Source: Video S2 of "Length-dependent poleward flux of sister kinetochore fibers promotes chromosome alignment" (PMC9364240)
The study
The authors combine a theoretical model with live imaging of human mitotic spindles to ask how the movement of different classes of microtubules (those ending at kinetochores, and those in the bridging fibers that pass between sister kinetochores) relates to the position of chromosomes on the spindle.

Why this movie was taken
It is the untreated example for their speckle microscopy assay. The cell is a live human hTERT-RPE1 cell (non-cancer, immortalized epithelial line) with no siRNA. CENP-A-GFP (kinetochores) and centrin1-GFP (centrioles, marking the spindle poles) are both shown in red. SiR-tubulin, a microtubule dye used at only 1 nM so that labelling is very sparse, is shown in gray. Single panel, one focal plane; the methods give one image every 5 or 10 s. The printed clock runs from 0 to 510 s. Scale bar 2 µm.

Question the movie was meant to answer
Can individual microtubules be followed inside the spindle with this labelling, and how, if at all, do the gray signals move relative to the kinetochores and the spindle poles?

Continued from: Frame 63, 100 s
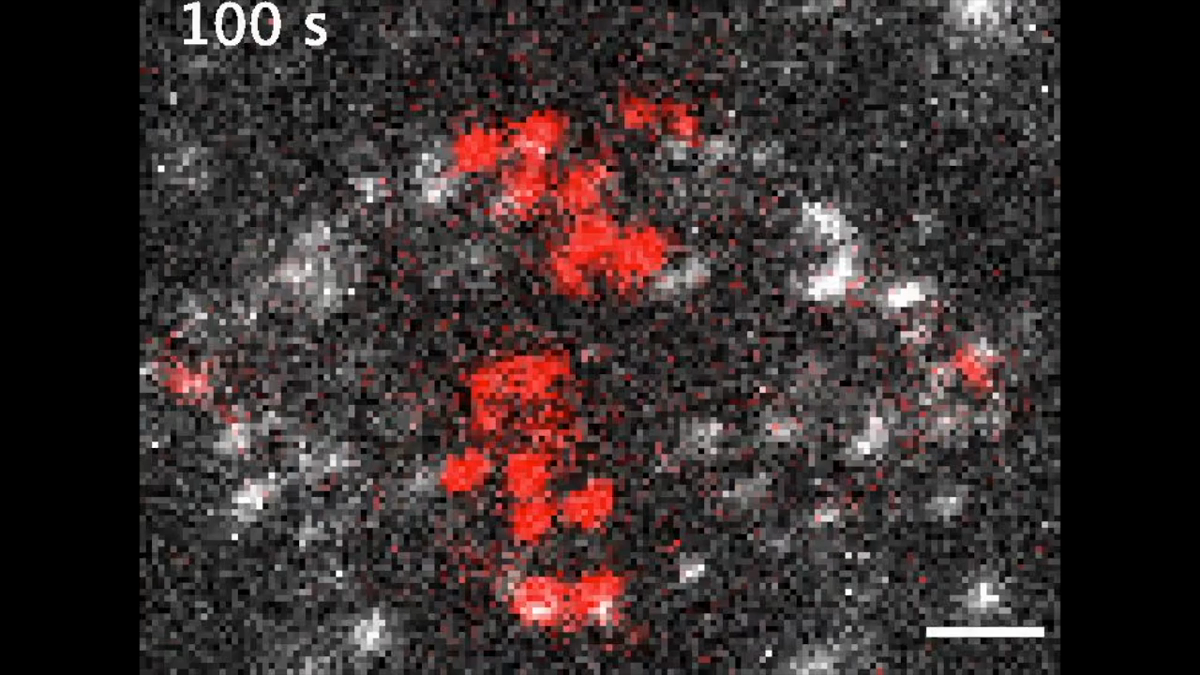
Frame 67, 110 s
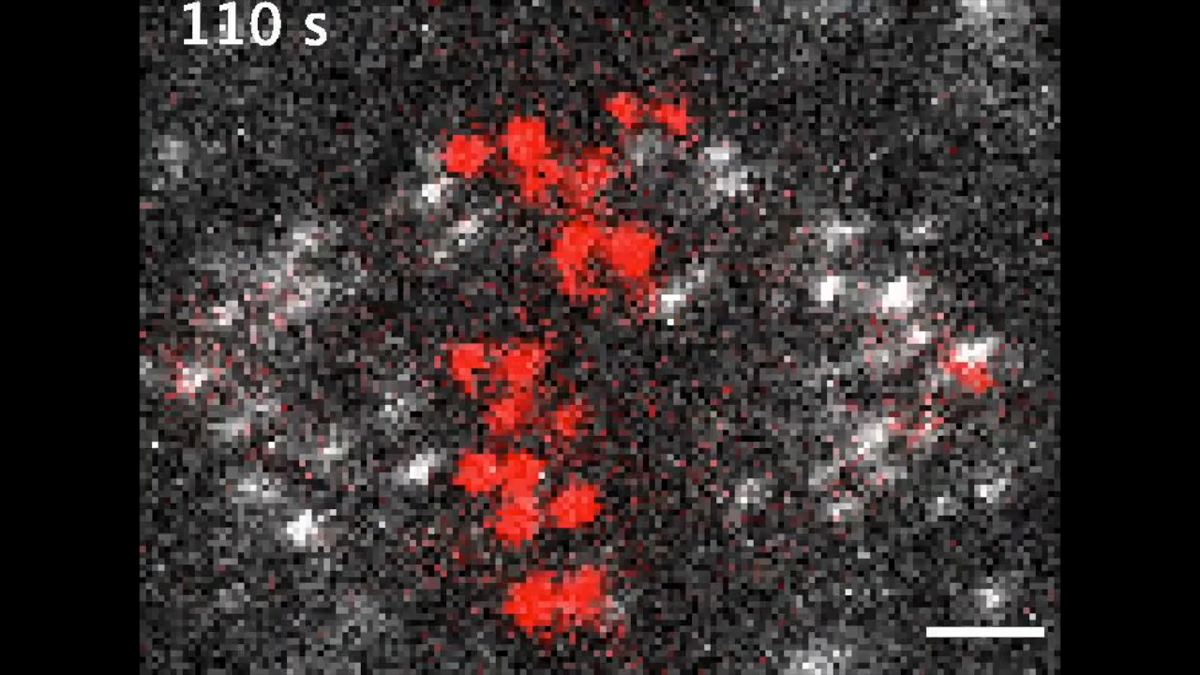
The metaphase chromosomes keep drifting together toward the same pole: most pairs advance only 0.1-0.35 µm while the poles barely move. One pair loses its stretch, closing from about 1.1 to 0.8 µm as its leading sister backs up about 0.2 µm and its trailing sister edges forward. Probably the leading k-fiber has switched from shortening to growth, easing centromere tension, although tilt could contribute.

A SiR-tubulin speckle now stands about 1 µm poleward of that leading kinetochore, in line with it, making it a k-fiber candidate. If it matches a faint patch seen there at 100 s, the lattice crept poleward while the kinetochore retreated, which would require tubulin addition at the kinetochore. Better focus on nearby kinetochores suggests it may simply have entered the plane.

The bridging candidate probably remains beyond the pair it passed, but it is now drawn out into two marks and shows no clear further sliding.  Several brighter patches nearer that pole also stay nearly fixed.

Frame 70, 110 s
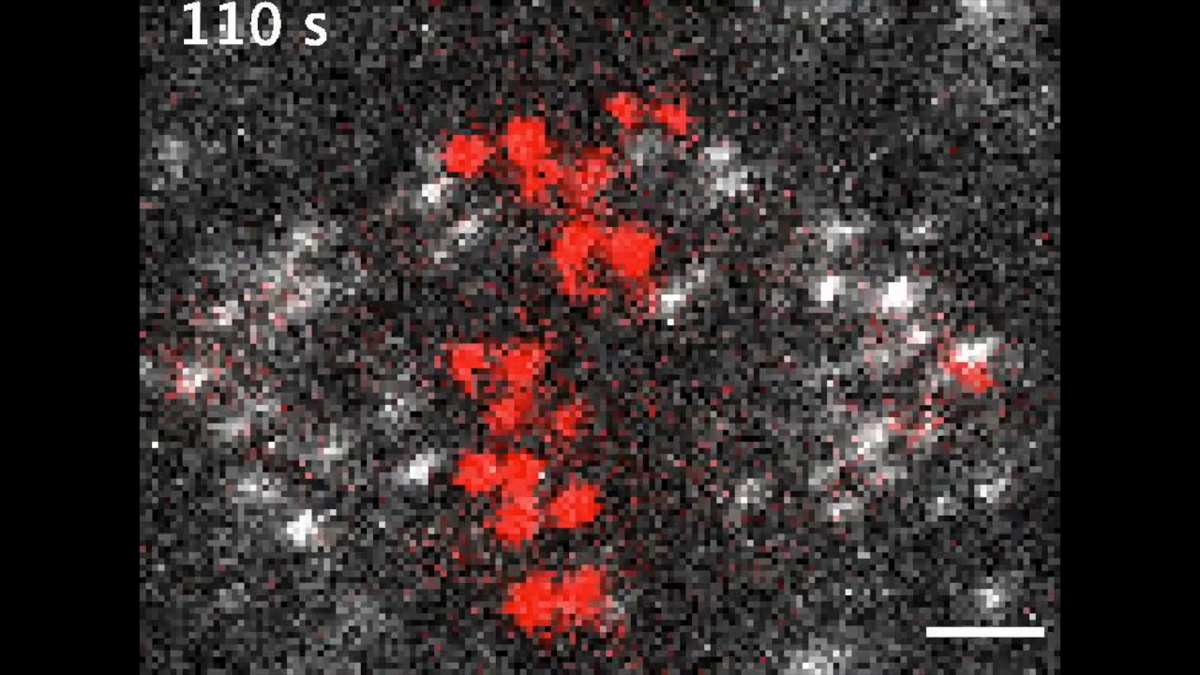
The spindle has not been sampled at a new time: the clock still reads 110 s, and the CENP-A, centrin and SiR-tubulin signals repeat down to the background noise. The stillness is one held exposure, so it does not show that chromosome drift or microtubule sliding has stopped. Sisters remain paired in metaphase.

The bridging candidate does call for some caution. Its SiR-tubulin signal is a short streak, roughly 0.8 µm long, slanting away from the pole-to-pole axis rather than curving toward the nearer pole as a bridging fiber should there. It may combine two labelled microtubules, or one that crosses the bundle, which weakens the match to the speckle that seemed to slide past its sisters.

The k-fiber candidate, about 1 µm poleward of its kinetochore, needs a new exposure. If its lattice fluxes, that gap should widen unless the kinetochore moves poleward as fast or faster.

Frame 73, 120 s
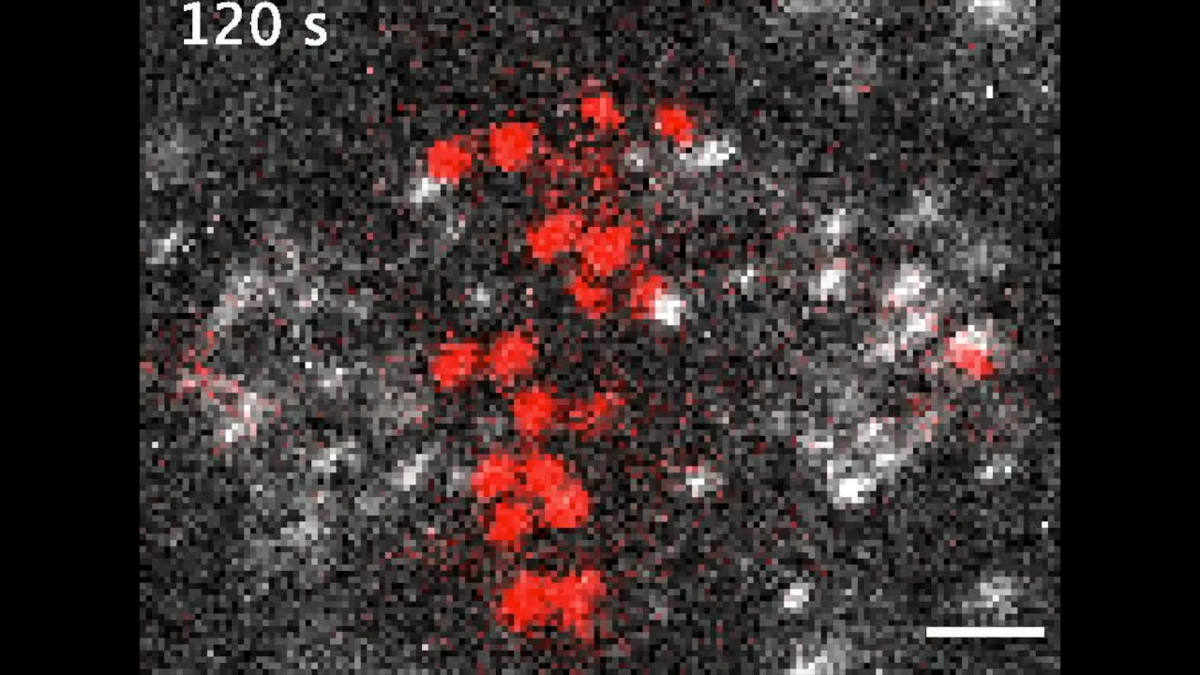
The group drift is breaking up as neighbouring metaphase pairs move in opposite directions. The central pair and others on its flank continue 0.2-0.4 µm toward the same pole, while two pairs on the other flank back away by about 0.35-0.45 µm. One outer pair stretches from about 0.8 to 1.3 µm as its leading sister advances and the trailing one hardly moves, probably raising centromere tension.

The k-fiber candidate passes its test: its gap from the kinetochore widens from about 1.0 to 1.4 µm. The kinetochore retreats while the SiR-tubulin mark creeps perhaps 0.1 µm poleward, so if both belong to one k-fiber, tubulin is being added between them, probably at the kinetochore. Most of the widening is chromosome movement, so flux itself remains uncertain.

The former bridging candidate now looks more like a k-fiber mark. The pair that advanced from the opposite half has come out from behind its neighbour, and its leading kinetochore now lies only about 0.35 µm short of the speckle, compared with about 1 µm at 80 s. The speckle has moved only about 0.3 µm poleward over those 40 s, so if it marks this k-fiber, the fiber is shortening mainly by losing tubulin at the kinetochore.

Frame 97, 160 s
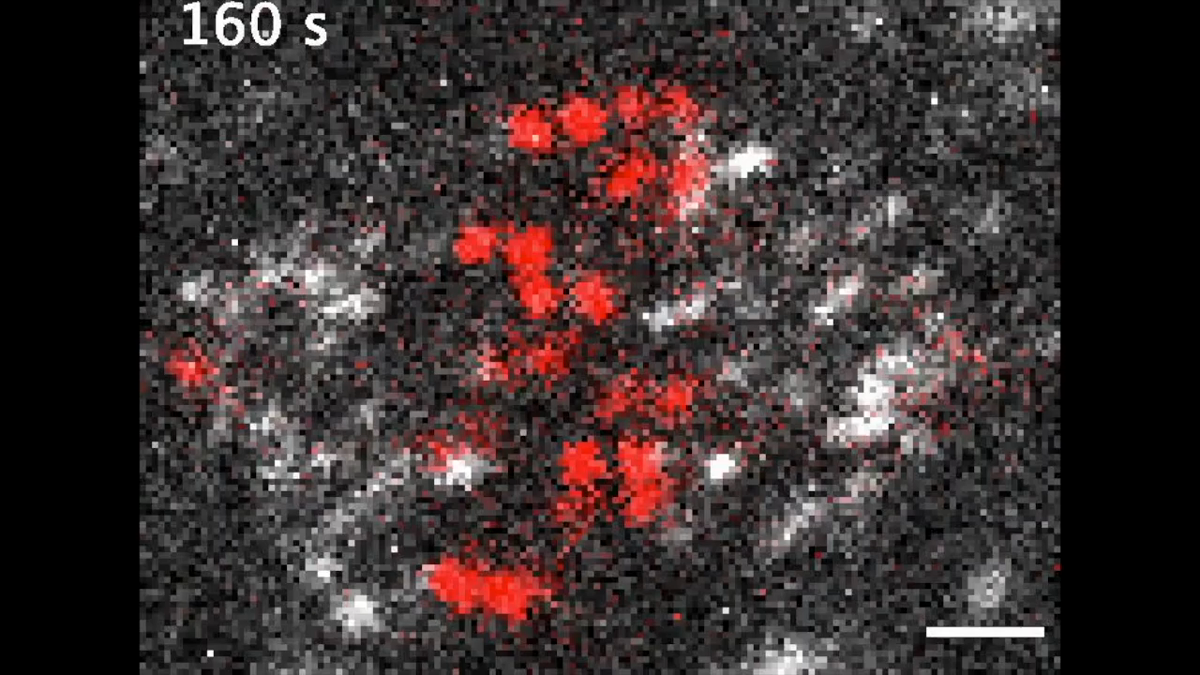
The metaphase chromosomes now oscillate largely independently: three or four pairs move 0.9-1.3 µm toward one pole over 40 s while at least three move 1.3-1.5 µm toward the other. Sisters stay paired and the poles barely shift, so neither anaphase nor drift explains this; probably k-fibers of individual pairs grow on one side and shorten on the other.

The speckle linked to a k-fiber at 120 s supports that reading. Its kinetochore advances slightly until 130 s, then reverses and retreats about 0.7 µm by 150 s, while the SiR-tubulin mark creeps only about 0.2 µm poleward. Their gap widens from roughly 0.3 to 1.1 µm, as expected if the k-fiber switches from losing to adding tubulin at the kinetochore. By 160 s the mark is a streak or two marks, so the match weakens.

A second speckle gives the converse case. It moves about 0.4 µm poleward, but a pair moving the same way nearly 1.5 µm closes on it. If this marks that pair's k-fiber, its kinetochore end is losing tubulin; a bridging or passing microtubule remains possible.

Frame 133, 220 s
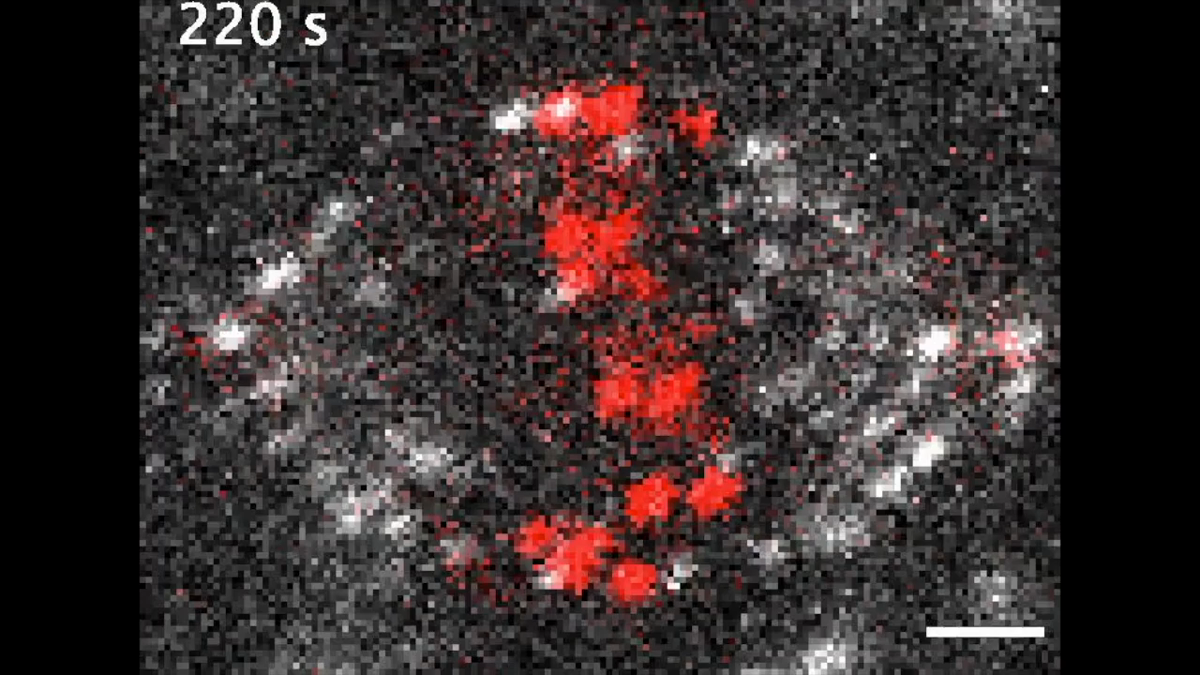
Several metaphase chromosomes reverse direction during this minute, and the plate tightens around the equator. Three or more pairs first move 1-1.8 µm toward one pole, then back off 0.4-0.9 µm after about 190-210 s. Two pairs lagging on the other side reverse toward the equator and travel about 1-1.8 µm. Probably k-fibers switch between growth and shortening, with centering forces favouring return. One outer pair stretches from about 1.3 to 1.5 µm while advancing, then relaxes to about 1.2 µm as its leading sister turns back first, consistent with centromere tension falling. Sisters remain paired, so this is not anaphase.

The SiR-tubulin streak followed at 160 s gives firmer evidence of sliding: it keeps its shape to 190 s and moves about 0.5-0.6 µm poleward while its neighbouring kinetochore barely moves, widening the gap from about 1.1 to 1.7 µm. That fits k-fiber flux at about 1 µm/min. The centrin spot ahead of it also moves outward, by about 0.3 µm from 170 to 190 s, so the streak gains less on its pole, and its slant leaves a bridging or passing microtubule possible. The second speckle vanishes by 170 s, leaving the converse case untested.

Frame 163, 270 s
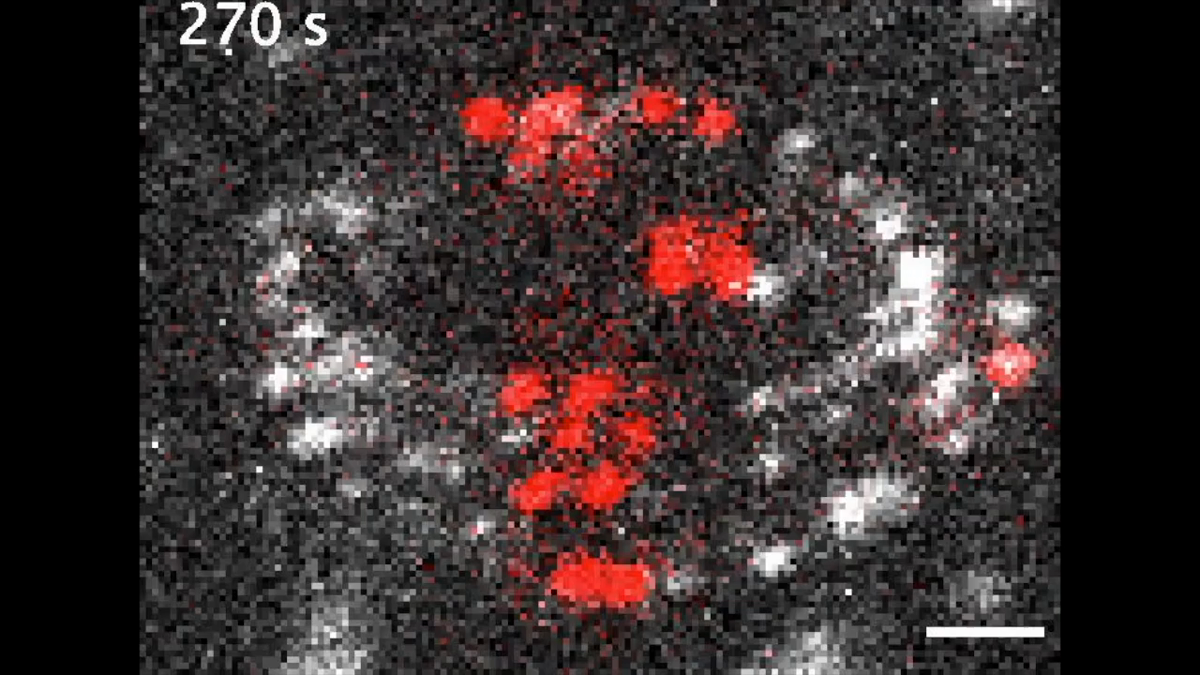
The metaphase plate loosens again as pairs cross the equator in opposite directions, probably because each pair's k-fibers switch independently. One pair travels steadily about 1.8 µm in 50 s, while another advances about 1.5 µm toward the opposite pole. In an outer pair, the leading sister stretches the centromere to about 1.5 µm, then reverses about 0.6 µm after 250 s. Its partner barely moves and spacing falls to 1.0 µm, consistent with the leading k-fiber switching to growth and tension falling.

A SiR-tubulin speckle revives the converse case. Between 230 and 260 s it creeps only about 0.2 µm poleward, but the following kinetochore closes the gap from about 1.3 to 0.4 µm. If it marks that k-fiber, tubulin is being lost at the kinetochore. Along the outer pair's poleward arc, two probable speckle matches creep 0.2-0.3 µm poleward even as the kinetochore retreats, supporting flux. The other pole's centrin leaves focus, so tilt may affect some displacements.

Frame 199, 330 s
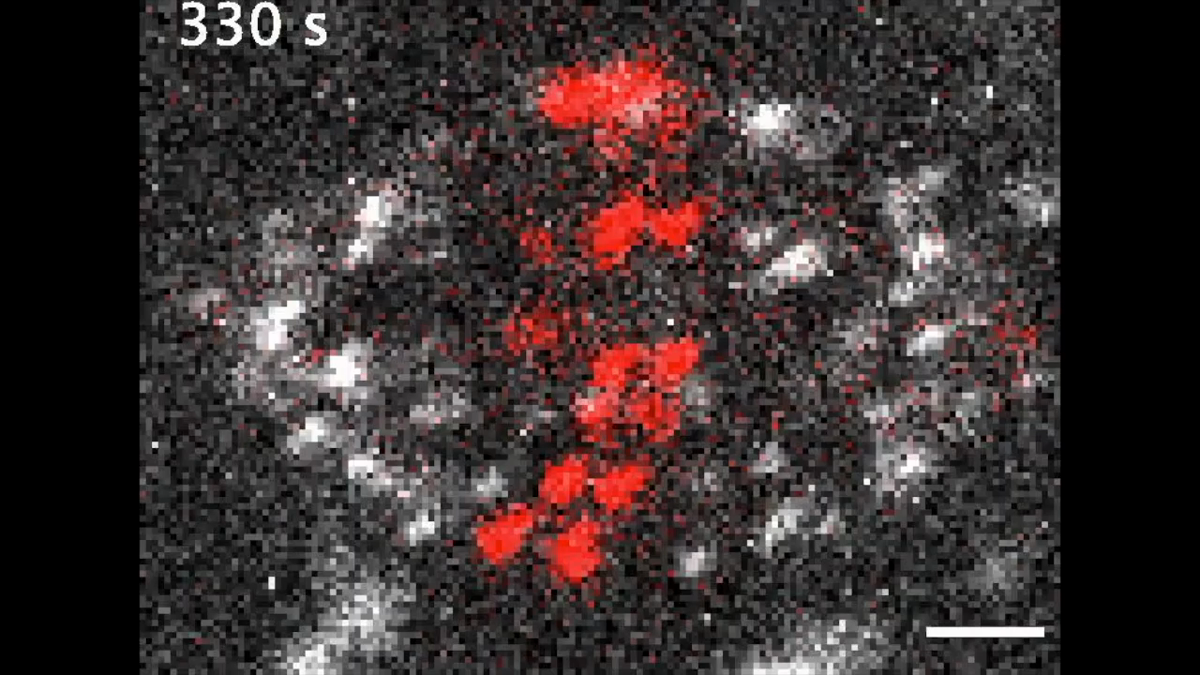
The metaphase plate tightens again around the equator, probably because k-fibers switching between growth and shortening favour centering. Two outer pairs on opposite sides of the equator converge by about 1 µm or more, and the off-centre pair beside them returns by at least 1 µm. A mid-plate pair reverses after about 290 s and moves about 1.7 µm the other way. In its neighbour, the formerly leading sister turns back first, shrinking the centromere from about 1.1 to 0.7-0.8 µm before it recovers, as expected if tension falls at reversal. One outermost pair instead leaves the equator, stretched from about 0.8 to 1.3 µm.

That pair gives good k-fiber evidence: between 290 and 330 s a SiR-tubulin speckle behind its trailing kinetochore creeps about 0.35 µm poleward while the kinetochore retreats about 0.6 µm, doubling their gap to about 2 µm. The centrin spot at that pole stays put, so the speckle really approaches its pole, at about 0.5 µm/min. If both share a k-fiber, tubulin adds at the kinetochore and is lost near the pole. The speckle briefly looks streaky at 300 s, so its identity is probable, not certain.

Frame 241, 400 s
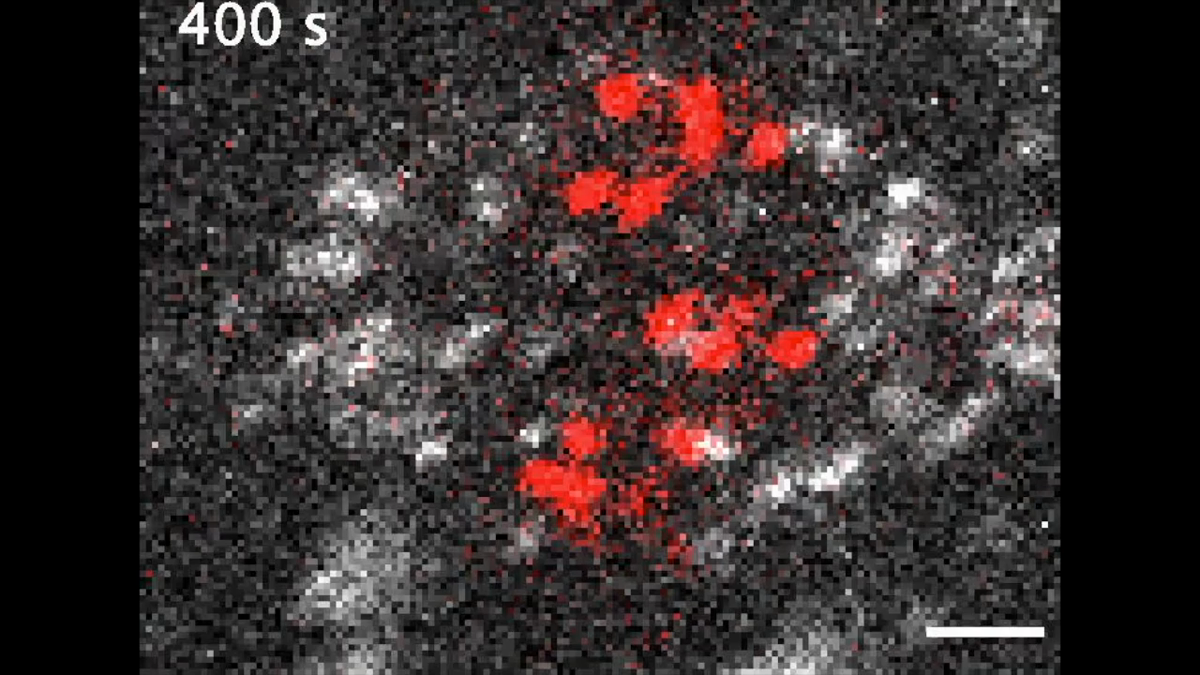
The metaphase pairs keep oscillating separately, probably as their k-fibers switch between growth and shortening. A mid-plate pair travels steadily about 1.6-2 µm toward one pole, while another moves about 1.2 µm the opposite way until 380 s and then turns back. In that second pair the leading sister turns first, retreating about 0.35 µm by 390 s while its partner moves only 0.1 µm, so spacing falls from about 1.2 to 1.0 µm, again consistent with lost pulling and lower tension.

A SiR-tubulin speckle overlaps a kinetochore near the lower-edge pairs at 370-380 s, then lies about 0.6 µm poleward of it by 400 s, though that kinetochore barely moves. Tubulin addition at the kinetochore could push the lattice poleward like this, but a bridging fiber sliding past would look similar. Between the sisters of the reversing pair, a bridging candidate stays nearly still from 360 to 370 s as they move past it, then disappears. Pole centrin is unclear by 400 s, so whole-spindle shift or tilt may contribute to the last displacements.

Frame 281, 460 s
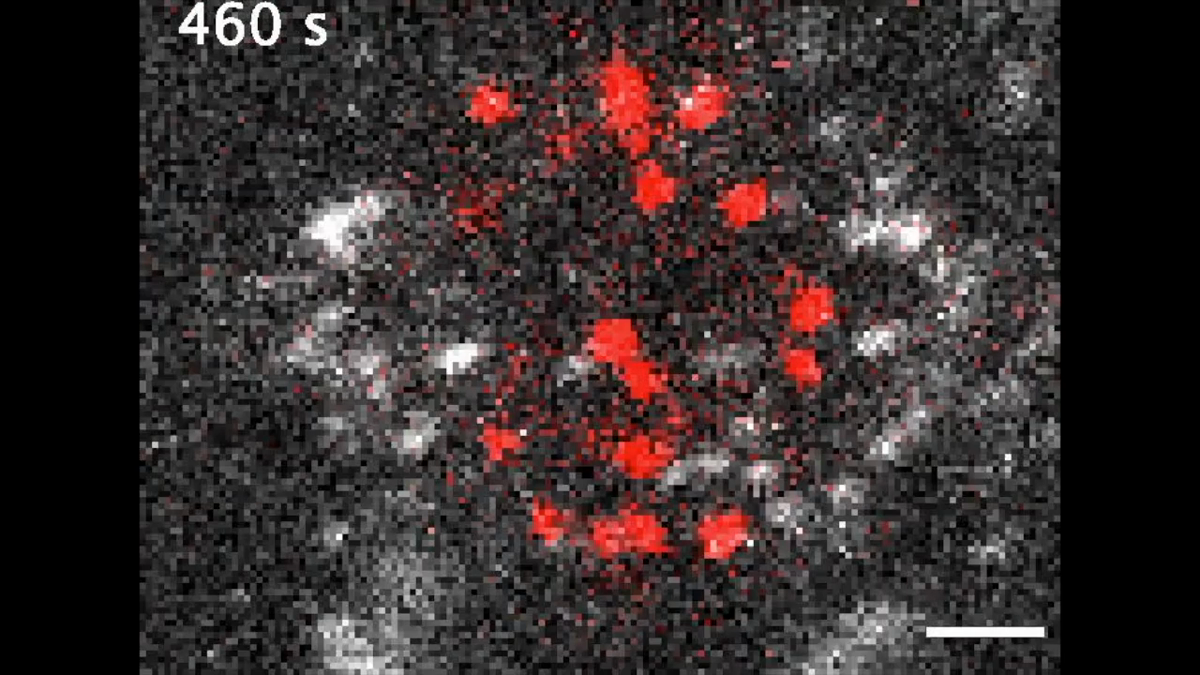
The spindle is entering anaphase, and the sister pairs do not all part at once. From about 430 s, two CENP-A spots mid-plate move 0.5-1 µm toward one pole while two facing spots move 0.7-0.8 µm toward the other. As sisters, they part steadily from about 1.4-1.6 to 2.7-3.4 µm in 30 s, roughly 3 µm/min, and pass the 1.5 µm limit of earlier centromere stretch without recoiling. Two other likely pairs, at the upper and lower sides, reach about 2.3 µm. This is no longer oscillation, in which spacing rises and falls again. Probably separase has begun to cut cohesin. An upper pair starts later, widening from 1.3 to 1.6 µm only after 450 s as its trailing sister stalls, and one pair is still near 1.3-1.4 µm. Crowding makes some pairings uncertain.

Between the parting mid-plate groups, a SiR-tubulin speckle stays nearly still from 440 s, then fades, favouring a bridging microtubule. The lower k-fiber candidate probably persists: its kinetochore retreats about 1 µm while the mark barely moves. A second speckle farther along creeps about 0.5 µm poleward after 420 s, compatible with flux in either fiber class.

